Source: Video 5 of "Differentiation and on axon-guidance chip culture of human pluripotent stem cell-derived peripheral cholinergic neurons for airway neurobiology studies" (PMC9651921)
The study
The authors differentiate human pluripotent stem cells (H9/WA09 line) through vagal neural crest cells towards peripheral cholinergic neurons using BDNF, and culture them in a PDMS chip on a glass coverslip. A somal and an axonal compartment are joined by tapered microchannels 450 µm long, designed to let axons through but hold back cell bodies.

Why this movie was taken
It is part of the functional test of the neurons. Cells are loaded with the calcium dye Fluo-4 AM (green, brighter when calcium rises) and filmed live on a Zeiss LSM 780 confocal. By its number, this movie views the axonal compartment, while KCl (60 mM) is added to the somal compartment. The methods state one image every 100 ms for 3 min, with KCl added after 30 s; the 383 frames here do not fit that, so the frame interval is uncertain. Single panel, no clock or scale bar.

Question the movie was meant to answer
Does calcium signal in the imaged axons change when KCl is applied to the somal compartment, and if so when and where?

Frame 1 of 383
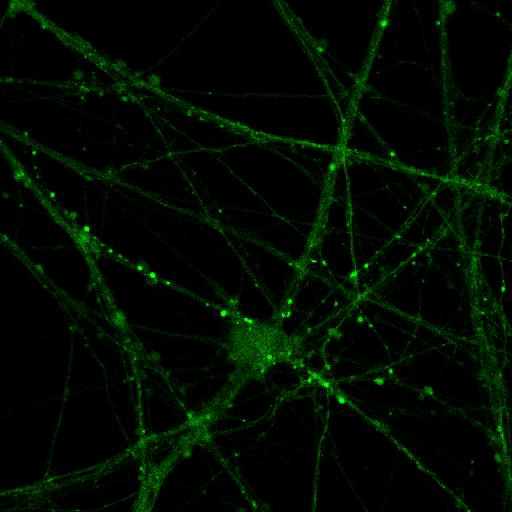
These are axons of human stem cell-derived peripheral cholinergic neurons, which have apparently grown through the microchannels and joined into a network of thick bundles and fine single processes. At rest, pumps and exchangers in the axon membrane and internal stores normally hold cytosolic calcium near 100 nM, so Fluo-4 stays dim. High KCl should depolarise the distant somata. If they fire, sodium-channel action potentials should travel down the axons and open voltage-gated calcium channels, raising Fluo-4 along shafts and at varicosities, where calcium would normally trigger acetylcholine release. The test is whether that signal reaches these axons; KCl leaking through the channels could mimic it by depolarising them directly.

The network looks to be at baseline: bundles carry weak, fairly even Fluo-4 signal, while beads strung along some fine axons are brighter. These beads are probably varicosities, where thicker cytoplasm or dye trapped in organelles adds signal, though swellings of stressed axons with raised calcium would look similar. Several bundles converge on a broad, diffusely labelled mass, which could be a cell body or small cluster that got past the channels, or a knot of axons; no nucleus is distinguishable. A single frame of a non-ratiometric dye cannot give absolute calcium, so each structure must serve as its own reference.

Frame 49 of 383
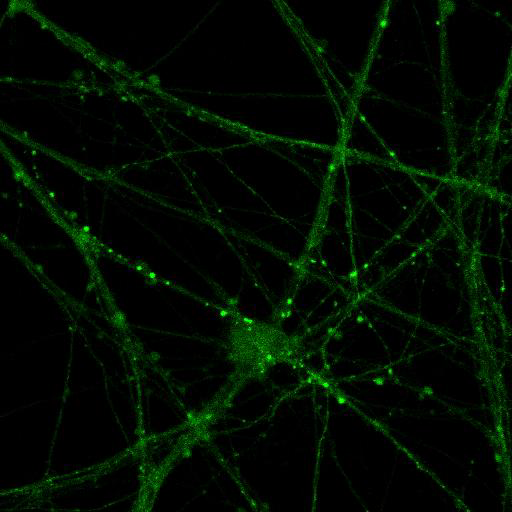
The axons mostly remain at resting calcium: Fluo-4 in the labelled network creeps up by only about 5%, with no abrupt rise or advancing front. This leaves no sign of a KCl response, although the timing of KCl addition is unknown. The brightest beads also mostly keep their positions and intensities, which favours thick varicosities or dye held in stationary organelles over repeated calcium transients or transported cargo.

One fine axon, crossing obliquely near the upper junction of bundles, is an exception. A bead beside the large bundle more than doubles its Fluo-4 signal, and the nearby shaft gains roughly half, climbing steadily from the first frames rather than in a burst. A second bead further along the same axon hardly changes. A slow rise in one stretch fits local calcium entry or weak clearance better than propagated spikes, which should reach both beads, and KCl leaking into this compartment should affect many axons together. The bead and shaft also look blurred at first, so this stretch settling into focus could explain part or all of the change.

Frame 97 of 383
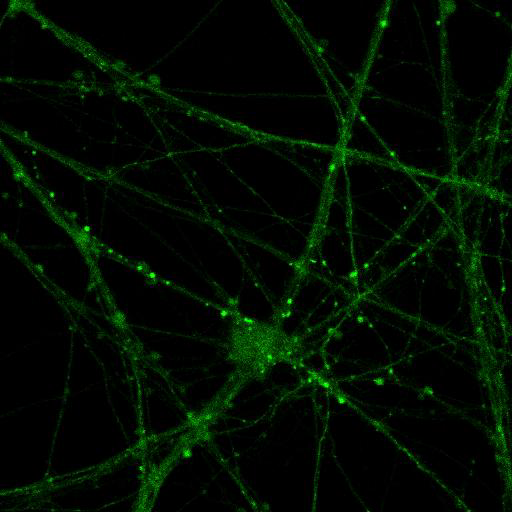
The axons are still holding calcium near rest. Fluo-4 in the bundles, fine shafts and central mass drifts up by only a few per cent, with no front entering along any bundle, so there is no sign of volleys from the somata or of KCl depolarising these axons directly. If the 383 frames span the full 3 min, KCl would have arrived near frame 64 and this would already be a missing or delayed response; at 100 ms per frame, it would still be baseline.

The bead on the fine oblique axon has levelled off at its raised signal without recruiting its neighbours, so it is a lasting local change rather than a firing transient. One swelling beside the thick bundle, just below the lower junction, brightens by about 70%, mostly from the middle of the interval onward. A slow rise confined to one swelling suggests local calcium handling, perhaps weak extrusion or release from stores, rather than a propagated spike, though a small focus change could produce it too.

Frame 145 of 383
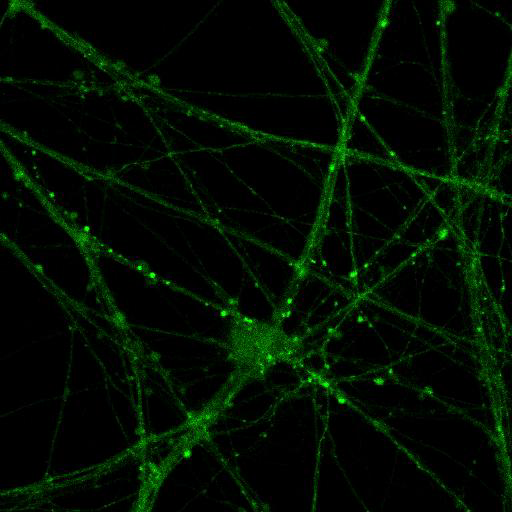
The axon network has now made its first shared calcium rise. From about frame 132 to 142, Fluo-4 steps up by roughly 10% along most bundles and many fine shafts, strongest in the large central bundle and barely present in the central mass and the beaded process to its left. All parts of the field step within a couple of frames of one another. Near-simultaneous onset fits spikes arriving from the somata and opening voltage-gated calcium channels better than potassium diffusing across the field. If the movie spans 3 min, the step comes about 30 s after the expected KCl addition; at 100 ms per frame it precedes KCl and would be spontaneous. A small focus jump could contribute, although beads that were already bright hardly change, which rules out a general gain in brightness.

Several swellings on different axons rise with the step and far more steeply. One, where a beaded process runs up to the right-hand bundles, had crept up slightly and then more than doubles within about ten frames, 1 s or nearly 5 s on the two timescales. Another beside the lowest bundle also more than doubles and is still climbing. The adjoining shafts rise much less, so calcium probably builds up locally at varicosities, through dense channels, store release or slow extrusion.

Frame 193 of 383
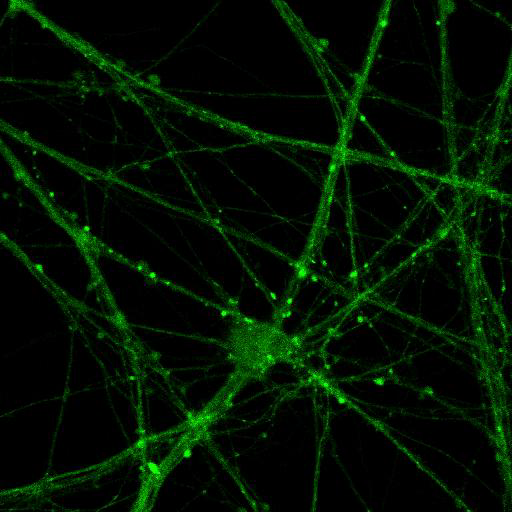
Calcium continues to rise across the axon network after the earlier step. Fluo-4 gains only about 7% up to frame 168, then accelerates and adds about 20% by frame 193, most clearly in the upper-left bundle, the large central bundle and around the junction below the central mass; the mass and the right-hand bundles gain less. A broad rise without a visible front would fit repeated spikes from many somata opening voltage-gated calcium channels along the shafts, or KCl leaking in and depolarising the axons directly. Faint fine axons also emerge, so a focus shift, perhaps caused by the KCl addition, could contribute, but the bundles brighten without a consistent change in apparent width, which a shift alone would not readily give.

Swellings respond more sharply than shafts. The one near the right-hand bundles peaks by about frame 156, then loses about a fifth of its signal and stays bright, so clearance there is partial. The one beside the lowest bundle keeps climbing and remains bright, suggesting sustained entry or poor extrusion. Just above the mass, two more swellings, one by the thick bundle and one on a fine axon, go from nearly invisible to bright between about frames 168 and 187, while their surroundings rise gradually. Their onset as the network rise accelerates suggests a shared trigger with local amplification.

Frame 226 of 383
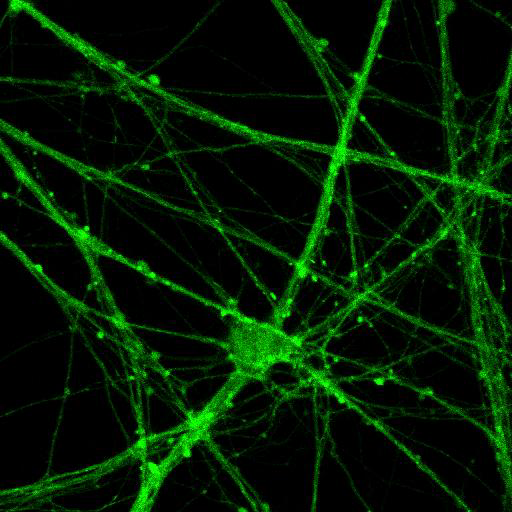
Calcium is now rising fastest, across almost the whole axon network: Fluo-4 climbs by a further 55% or so, to more than twice its early level. The bundles, fine shafts and central mass all take part; the mass's interior gains about half. The left and central bundles lead, and the right-hand bundles trail by roughly five to ten frames, which suggests bundles are recruited or loaded at different rates. The bundles keep nearly the same apparent width as they brighten, which argues that calcium, more than focus, drives the rise, although the mass's sharper outline leaves some focus contribution possible.

The ramp has no visible front. Spikes should cross this field within milliseconds, so repeated firing could build up calcium everywhere, with differences between bundles reflecting which somata fire. Slow potassium entry could also sustain channel opening directly, and uneven arrival could delay one side. If the movie spans 3 min, the first step came about 30 s after the expected KCl addition and the steep ramp about 50 s after it, roughly the time potassium needs to diffuse through 450 µm channels, so leakage is plausible for the ramp; at 100 ms per frame, both would precede KCl. The timing therefore cannot yet settle the cause.

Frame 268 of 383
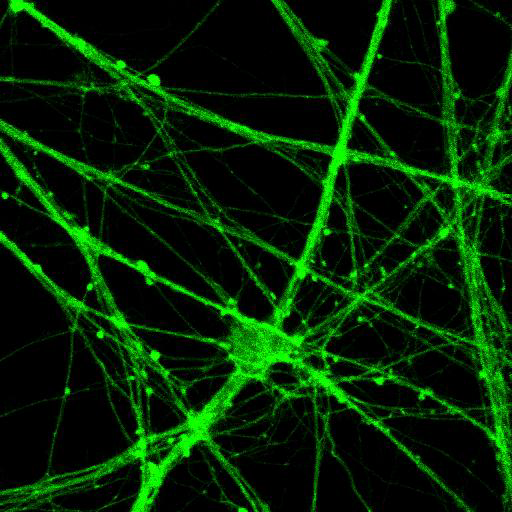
The axons are still raising their calcium, but the climb is slowing. Fluo-4 gains about a third over the interval, including about 7% after frame 254, and reaches roughly three times its early level. The right-hand bundles continue to trail the left and central ones. There is still no front and no decay, so extrusion may be starting to catch up with entry, although the brightest bundles are near display saturation, which could hide part of their rise.

This sustained climb slightly favours potassium reaching the axons and holding calcium channels open. In other cultured neurons, high KCl abolishes spiking, probably by inactivating channels, yet keeps calcium raised for as long as it is present (PMC7711227), so somatic firing would probably be brief, though slow calcium clearance could prolong its effect.

The central mass rises with the axons, its interior gaining about a quarter, while its rim and attached bundles remain brighter. Swellings remain individual: one on the strands left of the mass brightens distinctly by frame 247 and stays bright, while a few others dim. That suggests uneven local entry or clearance, with slight movement through focus still possible.

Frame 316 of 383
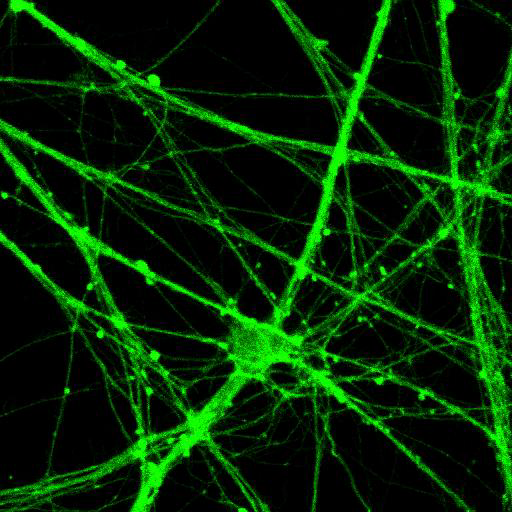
The axons are now reaching a calcium plateau. Fluo-4 rises a further 8–9%, mostly in the first half of the interval, and the slope is small by frame 316. The left and central bundles flatten first, near frames 280–290, whereas the right-hand bundles gain more and flatten about 20 frames later, so they were delayed rather than much weaker responders. Dimmer axons well below saturation level off on the same course, so the flattening is not just the display limit.

A steady level means entry and extrusion are coming into balance. In other neurons, axonal calcium usually clears within seconds once firing stops, so the longer timescale would point to continuing entry, probably through channels that inactivate slowly while potassium keeps the membrane depolarised. Continued spiking remains possible.

Individual swellings still diverge. One at the top of the right-hand bundles keeps enlarging and brightening, and a small one near the axon crossing right of the mass brightens by about half, while a few beads on fine axons dim. This fits local differences in calcium entry and clearance, or slight movement through focus.

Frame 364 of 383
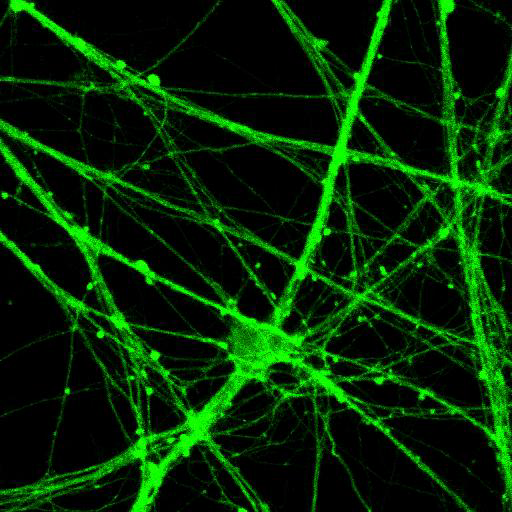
The axons hold their raised calcium, with no decay, second rise or oscillation: the network's Fluo-4 gains only about 1% and is flat after about frame 340. Counting from about frame 293, when the rise was nearly complete, the plateau has lasted about 70 frames, 7 s at 100 ms per frame or roughly 33 s if the movie spans 3 min. On the longer scale, entry probably continues to match extrusion, as expected if potassium keeps the axons depolarised. Impaired clearance would look similar. Most swellings also keep their positions and brightness, so local calcium handling seems to have settled.

The central mass is nearly stable too: its interior dims by only about 2%, slightly more at its left edge, while its rim and the bundles joining it stay bright. Two faint rounded darker areas persist inside it, one broad and one small. These could be nuclei of cell bodies that passed the channels, making a small cluster somewhat more likely than an axon knot, but gaps between axons running over the mass would look similar. The slight dimming cannot be read as calcium recovery.

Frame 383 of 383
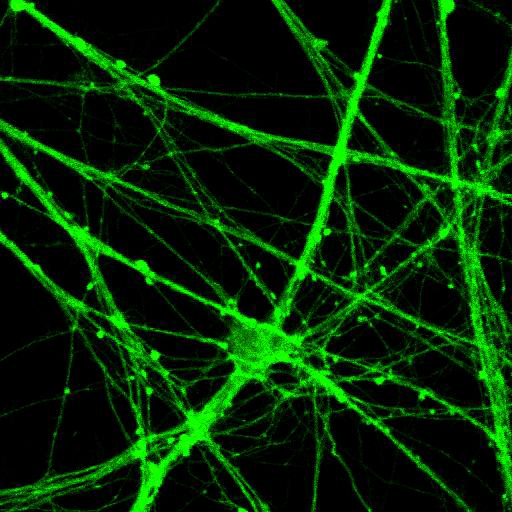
The axons end the movie with calcium still raised: Fluo-4 in the network changes by less than 1%, and no clearance begins. The plateau has lasted about 90 frames since the rise was nearly complete, 9 s or about 42 s, so entry probably still balances extrusion. The two darker areas in the central mass remain, so the possibility that they are nuclei is neither strengthened nor excluded.

The response therefore had stages: a small step across most of the network at about frames 132–142, a ramp that steepened from about frame 169 and tripled Fluo-4, and a plateau from about frame 293. The right-hand bundles lagged by 10–20 frames but reached a similar relative rise. Whether KCl caused it depends on the frame interval. If the movie spans 3 min, the step follows KCl by about 30 s and the steep ramp by about 50 s, which fits somal firing, potassium leaking through the channels, or one followed by the other. At 100 ms per frame, KCl would arrive near frame 300, during the plateau, with no visible response. Blocking sodium channels with tetrodotoxin would help separate conducted spikes from direct depolarisation.

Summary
These axons of stem cell-derived cholinergic neurons form bundles and fine, beaded processes around a broad central mass. Depolarisation opens voltage-gated calcium channels and raises Fluo-4 signal; pumps and exchangers then clear the calcium. Through about frame 131 the network stayed near its resting signal, drifting up about 10%, while single swellings changed on their own. At about frames 132–142 (62–66 s if the movie spans 3 min, 13–14 s at 100 ms per frame) most bundles stepped up together by roughly 10%, and several swellings brightened steeply. A ramp then steepened from about frame 169 and took Fluo-4 to about three times its early level, with no visible front; the right-hand bundles lagged by 10–20 frames. The rise was nearly complete by about frame 293 and held to frame 383 without decay or oscillation, probably because calcium entry continued to match clearance. A focus shift may have contributed, since fine axons emerged, but bundles kept nearly constant apparent widths while brightening several-fold, so it is unlikely to be the main cause. Near-saturated bundles could hide part of the rise, although dimmer axons show the same plateau.

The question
The movie answers this partly. Axonal Fluo-4 signal does change: it is low at frames 1 and 97, slightly raised by frame 145, more than doubled by frame 226, and sustained at frames 316 and 383. The rise is widespread, later on the right and proportionally weaker in the mass's interior, which still more than doubles. The link to KCl is unproven because the addition is not marked. If the movie spans 3 min, KCl arrives near frame 64, the step follows about 30 s later and the steep ramp about 50 s later; at 100 ms per frame, both precede KCl, expected near frame 300. A near-simultaneous step followed by a slow ramp would suit conducted firing followed by potassium leaking through the microchannels, but the movie cannot separate these.

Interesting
Fluo-4 in Video S4 of the same study, where cell bodies are visible, rises over about 45 frames and then loses about 60% of its gain, whereas these axons ramp for longer and do not decay. If both saw the same kind of stimulus, axons here may be depolarised longer or clear calcium more slowly. Confidence is low, because frame intervals and KCl timing are unknown; a marked addition with both compartments filmed together would test it.

Swellings rise more steeply than their shafts: several jumped with the first step, and others lit up as the ramp accelerated. One lost about a fifth of its signal before the network ramp raised it again, another beside the lowest bundle stayed bright to the end. This could reflect varicosities with their own calcium channels or stores. Confidence is moderate; a ratiometric indicator with z-stacks, plus cadmium or thapsigargin, could test it.

The process left of the central mass changes from conspicuously beaded (frame 1) to a more continuous bright shaft (frame 226). Shaft calcium may have risen to match dye-rich varicosities, or the focal plane moved to another part of the bundle; its nearly constant width favours the first. Confidence is low to moderate; a calcium-insensitive membrane marker would distinguish these.

The central mass has a bright rim and two faint darker areas inside it, visible from the later part of the rise to the end. It may be a small cluster of cell bodies that passed the channels, which would compromise the axon-only compartment, or a knot of axons. Confidence is low; nuclear and MAP2 staining would identify it.

